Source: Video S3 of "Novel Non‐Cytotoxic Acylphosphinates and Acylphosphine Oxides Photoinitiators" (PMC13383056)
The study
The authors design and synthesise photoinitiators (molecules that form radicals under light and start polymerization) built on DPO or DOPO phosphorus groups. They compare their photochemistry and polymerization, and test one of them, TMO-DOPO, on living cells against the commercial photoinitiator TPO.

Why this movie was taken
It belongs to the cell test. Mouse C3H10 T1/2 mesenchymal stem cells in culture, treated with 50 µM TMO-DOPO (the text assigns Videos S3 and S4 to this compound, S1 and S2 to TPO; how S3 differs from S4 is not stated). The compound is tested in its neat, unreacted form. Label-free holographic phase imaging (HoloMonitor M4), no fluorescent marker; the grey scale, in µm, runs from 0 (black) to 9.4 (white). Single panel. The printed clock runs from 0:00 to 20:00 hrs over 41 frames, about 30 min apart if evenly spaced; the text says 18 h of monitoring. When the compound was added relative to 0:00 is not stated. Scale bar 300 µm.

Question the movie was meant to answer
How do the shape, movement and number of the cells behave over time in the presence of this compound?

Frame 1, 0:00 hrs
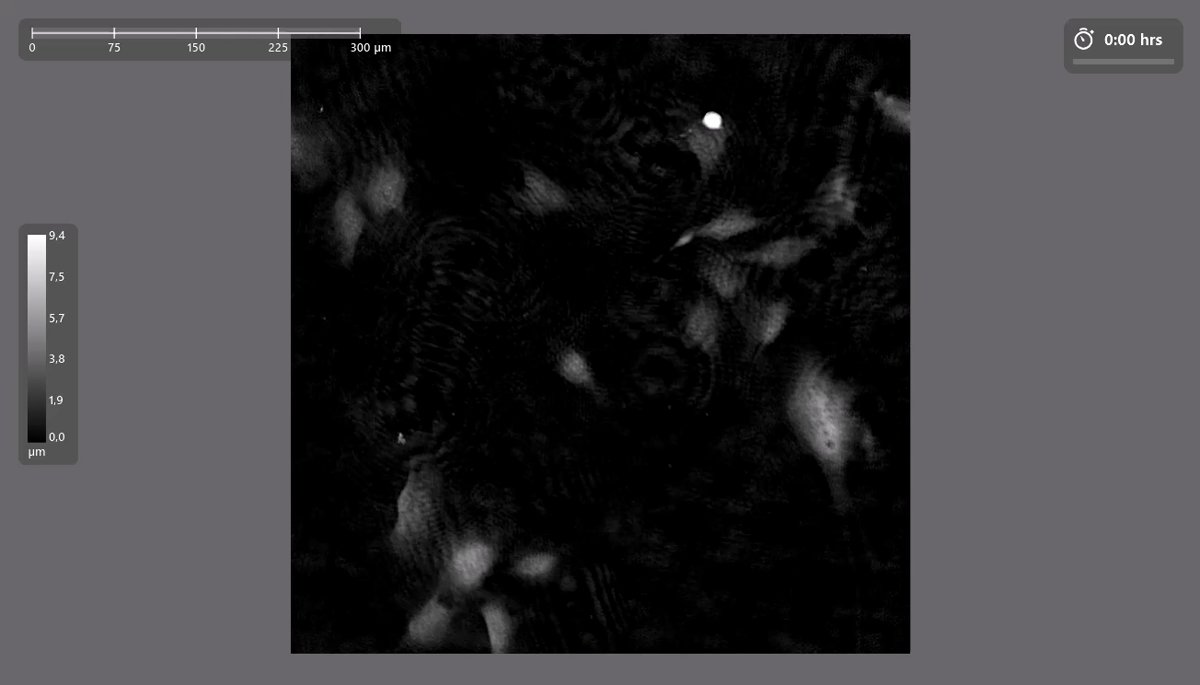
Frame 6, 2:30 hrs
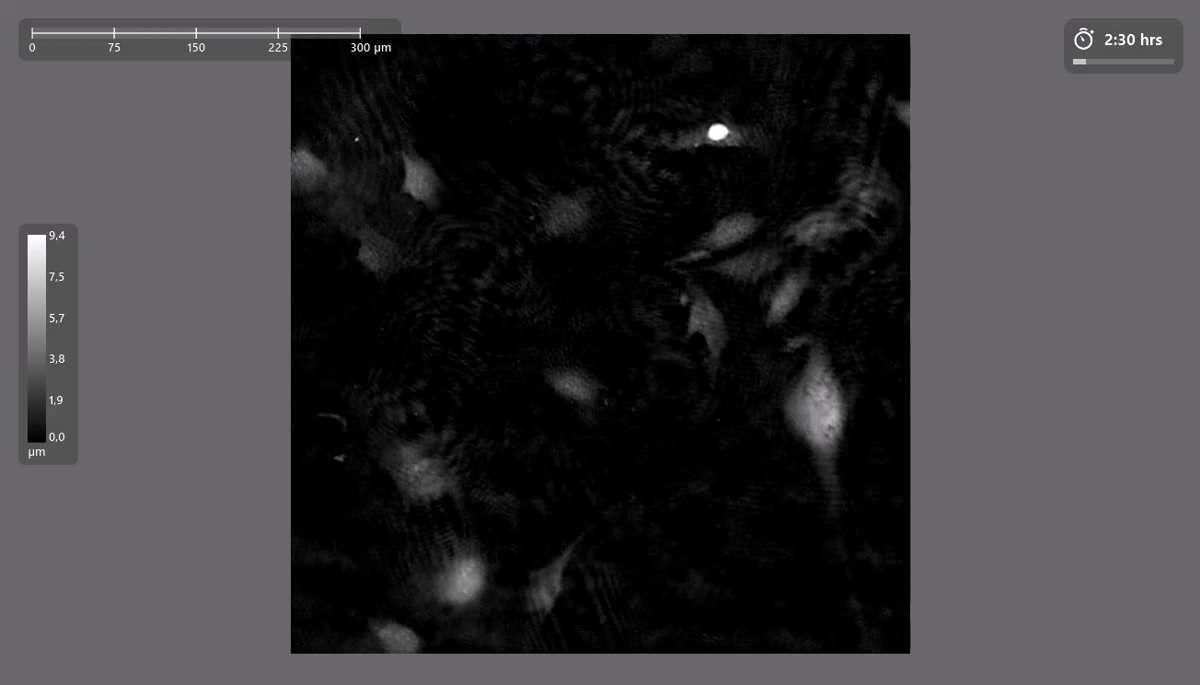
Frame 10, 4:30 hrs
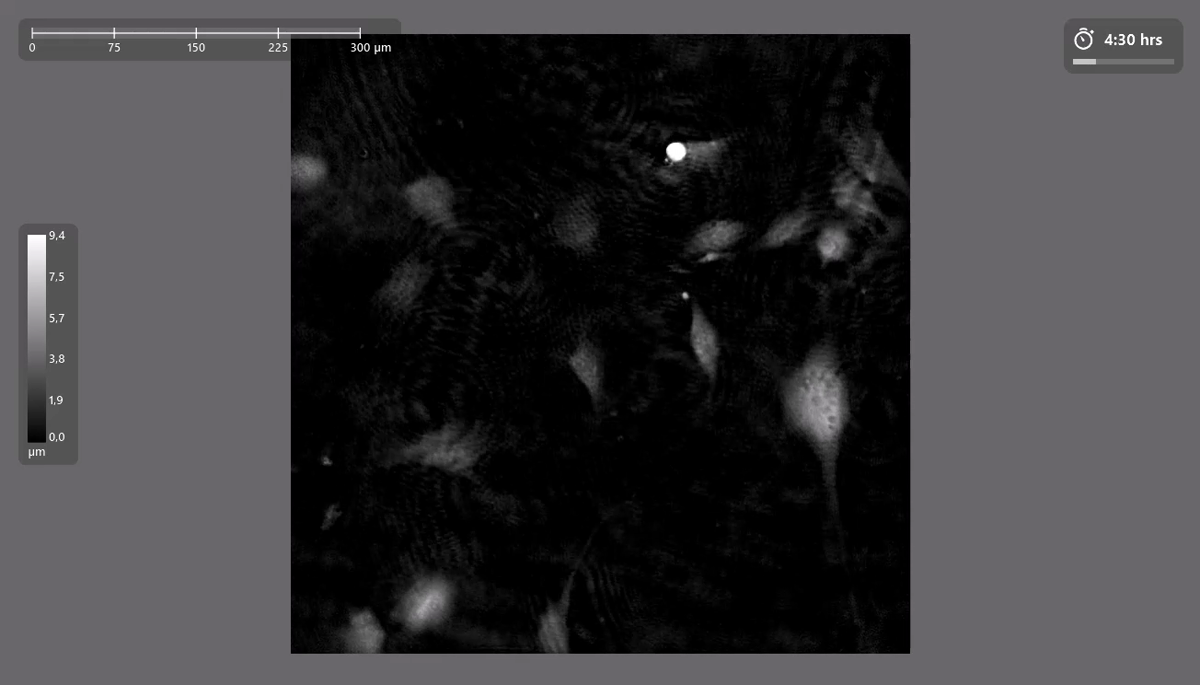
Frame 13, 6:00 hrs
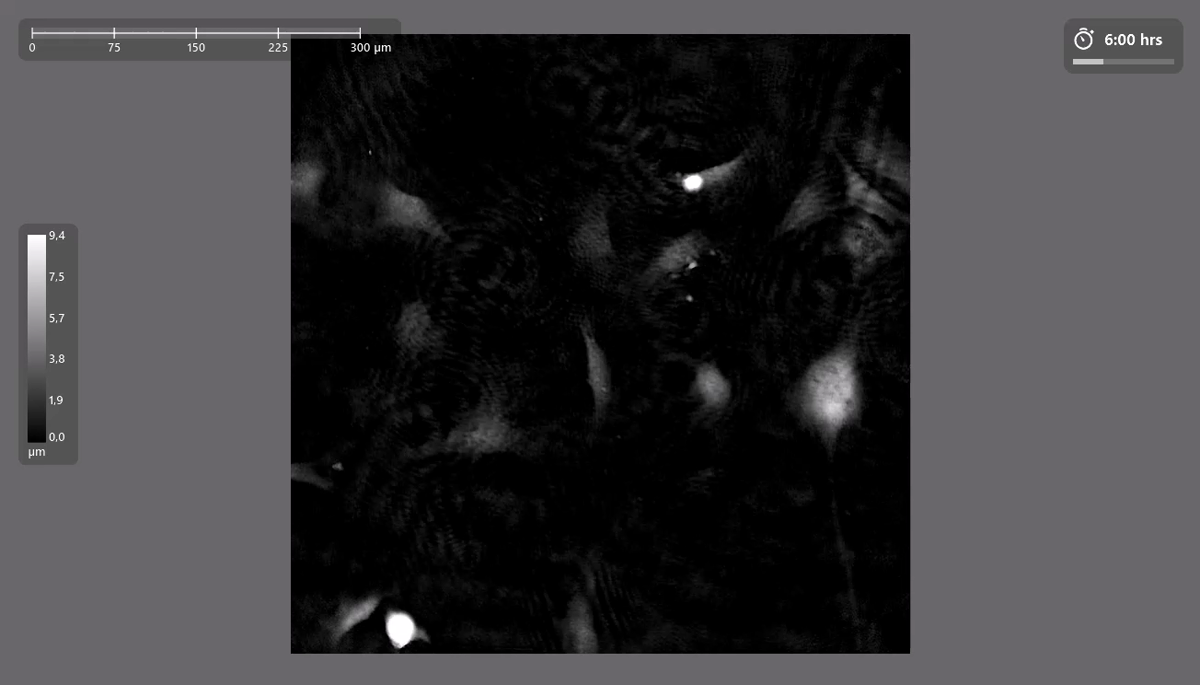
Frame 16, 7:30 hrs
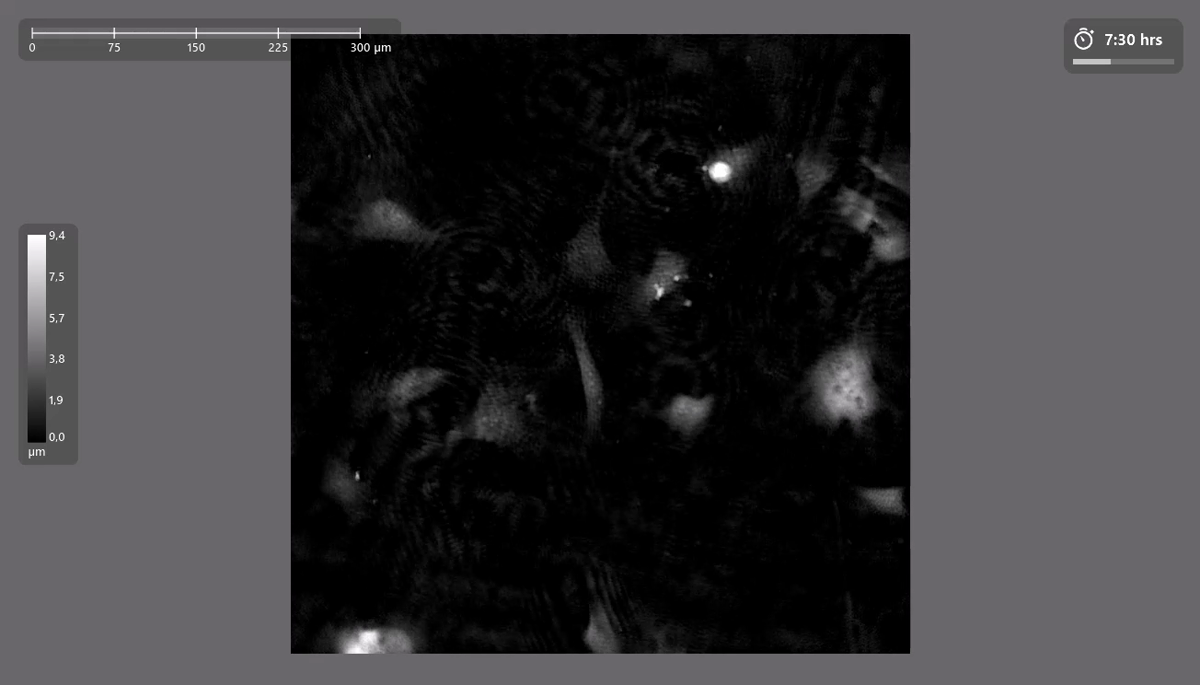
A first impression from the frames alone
No mitosis for the first 5.5 h, then repeated mitoses: an initial mitotic lull. Seen: none of the roughly 15 to 20 cells rounds and splits before 6:00. Probable or resolved mitoses then follow at about 6:00, 8:00, 11:00, 11:30, 12:30 and 16:00 to 17:30. The summary says two-lobed cells in S4 also appear only from about 7:30, so the early gap may be shared by both TMO-DOPO fields. The notes discussed only the late burst. Inference: if these cells cycle about once a day (an assumption), several early divisions would be expected, so zero is somewhat surprising. A transient G2 delay from the compound, the medium change, cooling or plating could cause it. Small numbers and uncertain exposure time leave chance open.

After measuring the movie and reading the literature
No cell seen dividing in first five hours
In two films of mouse cells given a new light-curing chemical, none of about twenty division-like events fell in the first five hours, but without untreated cells this gap may be chance or the handling of the cells.

The test this claim most needs, divisions in medium-changed cells without the compound, cannot be run: no such field is supplied. The cause is therefore untested.

Cells round up and thicken to divide, and holographic phase images show this as a bright disc that becomes two lobes and then flat cells. In S3 no cell clearly does this until 6:00; the one bright sphere before then rides on a flat cell for hours. About ten events follow, to 17:30. In S4 the first is at 5:00, not 7:30 as the first reader was told, with about ten in all. So 0 of about 20 events (0 of 16 strict) in two fields fall before 5:00; per five hours the counts are 0, 6, 6 and 8. Several early events lie at the frame edge, two interior S4 roundings seem to end as one cell, and one S3 cell at 4:30 compacts partly and re-spreads.

With a constant rate four to five events would be expected before 5:00. The pooled chance of none is 0.010-0.025, but 0.10-0.16 if events come in pairs; each field alone gives 0.07-0.14. A gap of five hours somewhere has probability 0.11-0.27. The window was chosen after looking.

The supplement gives the timing: compound-containing medium was put on just before imaging, on cells seeded the day before. Exposure and handling coincide. TPO cells round up within about an hour and cannot serve as a control; their paired round cells at 0:00 are ambiguous.

The source paper already plots a related trace. In Figure 7f the TMO-DOPO count has no net rise to 5.5 h, then jumps, while the text says numbers increased steadily. But the curve is equally flat from about 6 to 12 h, when events are seen, and a lag model fits hardly better than simple growth. Figure S42 could not be displayed.

Chance is the leading reading (about 45 per cent), a handling lull next (38), a compound effect possible (11), missed events last (6). No surge of released cells follows the gap, which is against a hold with sudden release. Nearest papers opened are the source itself and a holographic toxicity study with a medium control (PMC8870653, one passage). What is left as new is a small event count. Scoring all ten locations against vehicle wells would settle it.

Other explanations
(1) Handling lull (plating the day before, medium replaced just before imaging, new lid, moving to the stage), about 38 per cent. For: timing fits and both fields agree. Against: statistics weak, no handled-only control. (2) Transient effect of TMO-DOPO on entry to mitosis, about 11 per cent. For: compound was added just before 0:00. Against: no vehicle, and no surge of released cells after the gap (6, 6, 8 per 5 h). (3) Missed early events, about 6 per cent. For: 30-min sampling, edge losses, the 4:30 compaction. Against: the same method catches about 20 later events. The TPO fields show paired rounded cells at 0:00: if these are recent divisions they speak against a handling lull, but they may be neighbours rounding from toxicity, and Fig 7c,d TPO panels are reproduced from earlier work, so the TPO series may be a different experiment.

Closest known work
Nearest opened: PMC13383056 (source paper): Fig 7f already plots the early plateau; it does not score divisions or discuss the plateau. Left as new: only the event count itself (0 of about 20 before 5:00, two fields). PMC8870653 (opened, one passage returned): 24 h label-free holographic toxicity test with NIH-3T3 fibroblasts and a medium control; same kind of assay, has the control missing here; the passage does not describe an early gap and the rest was not read. Not opened, search abstracts only: PMC4299496 (NIH3T3 divisions phased with the circadian clock), PMC5007458 (reversible G2 arrest after DNA damage), PMC3720612 (cold then rewarming over days). That plating or medium change can delay division is general cell-culture knowledge; my searches found no paper measuring it in C3H10T1/2 cells.

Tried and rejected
Bright sphere at 0:00 as a mitosis: rejected, it rides on a flat cell for about 8 h. Detector blindness: the same threshold finds later events, though gentle roundings below 6.5 um would be missed. Fixed 19.8 and 14.3 um objects at the top of S4 and S2 are scale-bar overlay. Automatic cell counts merged flat cells, so rates rest on approximate eye counts. Lag model on hand-read Fig 7f: not favoured; a second plateau at about 6-12 h. TPO fields as internal control: unusable. Surge after the gap: not found.

